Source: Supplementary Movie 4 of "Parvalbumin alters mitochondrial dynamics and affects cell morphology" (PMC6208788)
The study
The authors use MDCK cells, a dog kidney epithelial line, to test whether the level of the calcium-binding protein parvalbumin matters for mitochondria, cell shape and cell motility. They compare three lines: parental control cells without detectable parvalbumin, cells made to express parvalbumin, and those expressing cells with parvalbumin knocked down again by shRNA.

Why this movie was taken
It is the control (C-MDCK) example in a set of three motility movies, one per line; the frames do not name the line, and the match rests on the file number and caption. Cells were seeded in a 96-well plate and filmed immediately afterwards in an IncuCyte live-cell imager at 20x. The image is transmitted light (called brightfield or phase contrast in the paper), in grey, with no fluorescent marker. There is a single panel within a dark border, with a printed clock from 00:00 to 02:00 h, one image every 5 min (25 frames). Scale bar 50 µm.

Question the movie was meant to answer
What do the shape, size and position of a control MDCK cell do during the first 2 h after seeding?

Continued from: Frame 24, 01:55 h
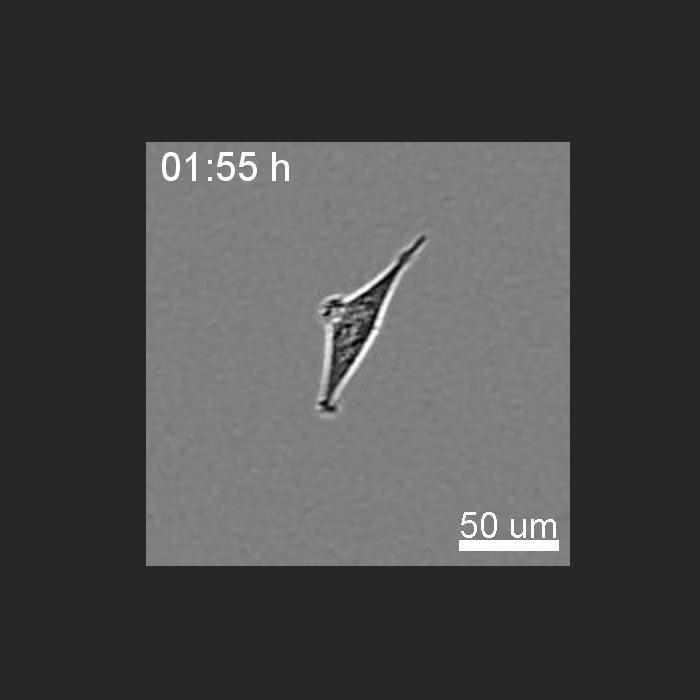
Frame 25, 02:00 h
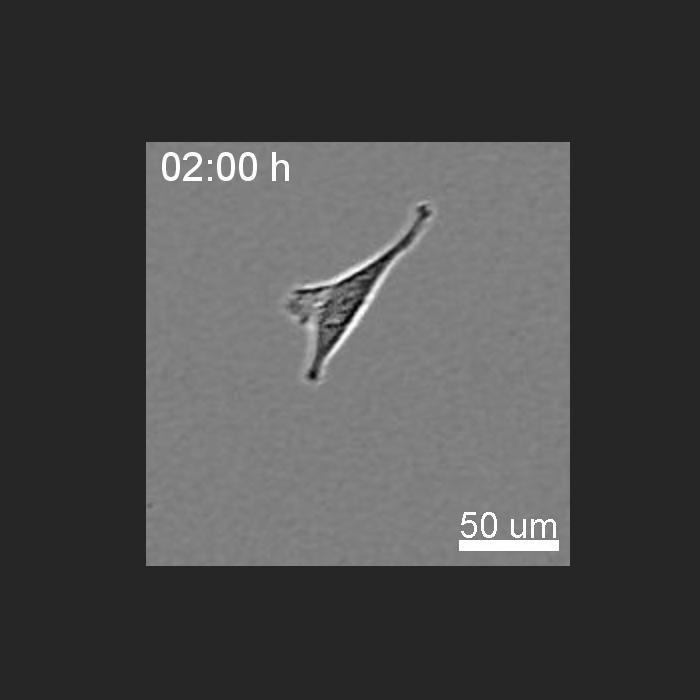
The MDCK cell turns the flank ruffle into a true third arm, returning from a spindle to a three-cornered pull as the movie ends. The ruffle becomes a thin lamella with a dense, uneven margin, widening from about 11 to 16 µm as its edge moves out roughly 17 µm. Actin polymerisation probably drives it, while the concave edges beside it suggest tension toward the two older ends. The cell's covered area rises by about a fifth, to its largest of the movie.

The spindle stays about 100 µm long. Relative to marks on the plastic, which shift about 7 µm with the stage, the spike advances about 6 µm and regains a small ruffled knob. The opposite foot slides about 12 µm inward and toward the new lamella and narrows to one dense point, while the body moves about 10 µm. That foot's adhesion has probably begun to slip, so it may release next.

Over 2 h this presumed control cell has kept rebuilding and dropping arms, without settling into a lasting front or rounded spread shape.

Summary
A lone epithelial cell moves by balancing actin-driven protrusion, integrin adhesion and actomyosin contraction, a mechanism known from other work and only inferred here from shape. This MDCK cell began lobed and about 40 µm across, polarised within 10 min and stretched to nearly 80 µm by 15 min. It released its rear by 20 min, and its body lay about 70 µm from its start at 25 min, measured against marks fixed to the plastic. One front corner of 15 min seems to have stayed near the same spot as side foot and then tail until about 30 min; when it let go, a speck, probably membrane, was left there. From 30 to 55 min the cell opened opposing corners, became a spindle, turned by about a right angle and travelled some 50 µm on that new course, recoiling to about 45 µm long. From then until about 01:30 it mostly reshaped, with its body ending within about 8 µm of where it had been. It repeatedly built two or three arms and lost one, probably when adhesions failed under tension (by 01:10, 01:35, 01:45 and 01:50). The spindle reached 95–100 µm at 01:40 and about 100 µm at 01:55. At 02:00 a third lamella had formed and no lasting front had emerged.

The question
The movie answers this for one cell. Shape is clear: the cell goes from lobed (00:00) to wedge (00:25), compact triangle (00:55), three-armed (01:30) and long spindle with a side lamella (02:00). Size changes in length, from about 40 to 100 µm with retractions between, and in covered area, from roughly 1,100 µm² at the start through a low of 1,000 µm² (00:55) to nearly 2,000 µm² (02:00). Position, corrected for about 36 µm of stage drift over the movie, shifts most in the first 55 min (about 2.6 µm/min along its path, against 1.4 µm/min afterwards, partly through shape change). The body reaches about 85 µm from its start and ends about 70 µm away. The cell already looks attached at clock zero, so first contact is missed. One of the two companion motility cells stays compact, about 30–50 µm long, and the other also reaches about 100 µm; their lines are known only from file order. One cell, whose control identity is inferred, cannot show what is typical or what parvalbumin does.

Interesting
First, flanks that lose an arm can protrude again: the flank cleared by 01:10 bears a foot by 01:20, and the one cleared by 01:50 ruffles at 01:55. Released membrane or local Rac activity might prime the site; in other cells Rho activity rises before retractions and Rac activity before protrusions (PMC8942371). The sequence is clear, the cause a guess; a Rac biosensor with laser-cut arms would test it.

Second, travel gives way to stretching in the second hour, with the body shifting less than 10 µm net between 00:55 and 01:30 even after drift is removed. Adhesions might be strengthening as matrix is deposited. I am fairly sure of the change in this cell but not that it is general; many cells with tagged paxillin and different coatings would test it.

Third, covered area peaks when three arms are out (01:05, 01:30, 02:00) and drops by roughly a fifth when one of them is lost (01:10, 01:35), while cross-body lines come and go. The cell may store membrane in folds when it contracts and pay it out into new arms. I am fairly sure of the area change, unsure of folds; fast confocal imaging of membrane, actin and volume would distinguish folds from actin bundles.

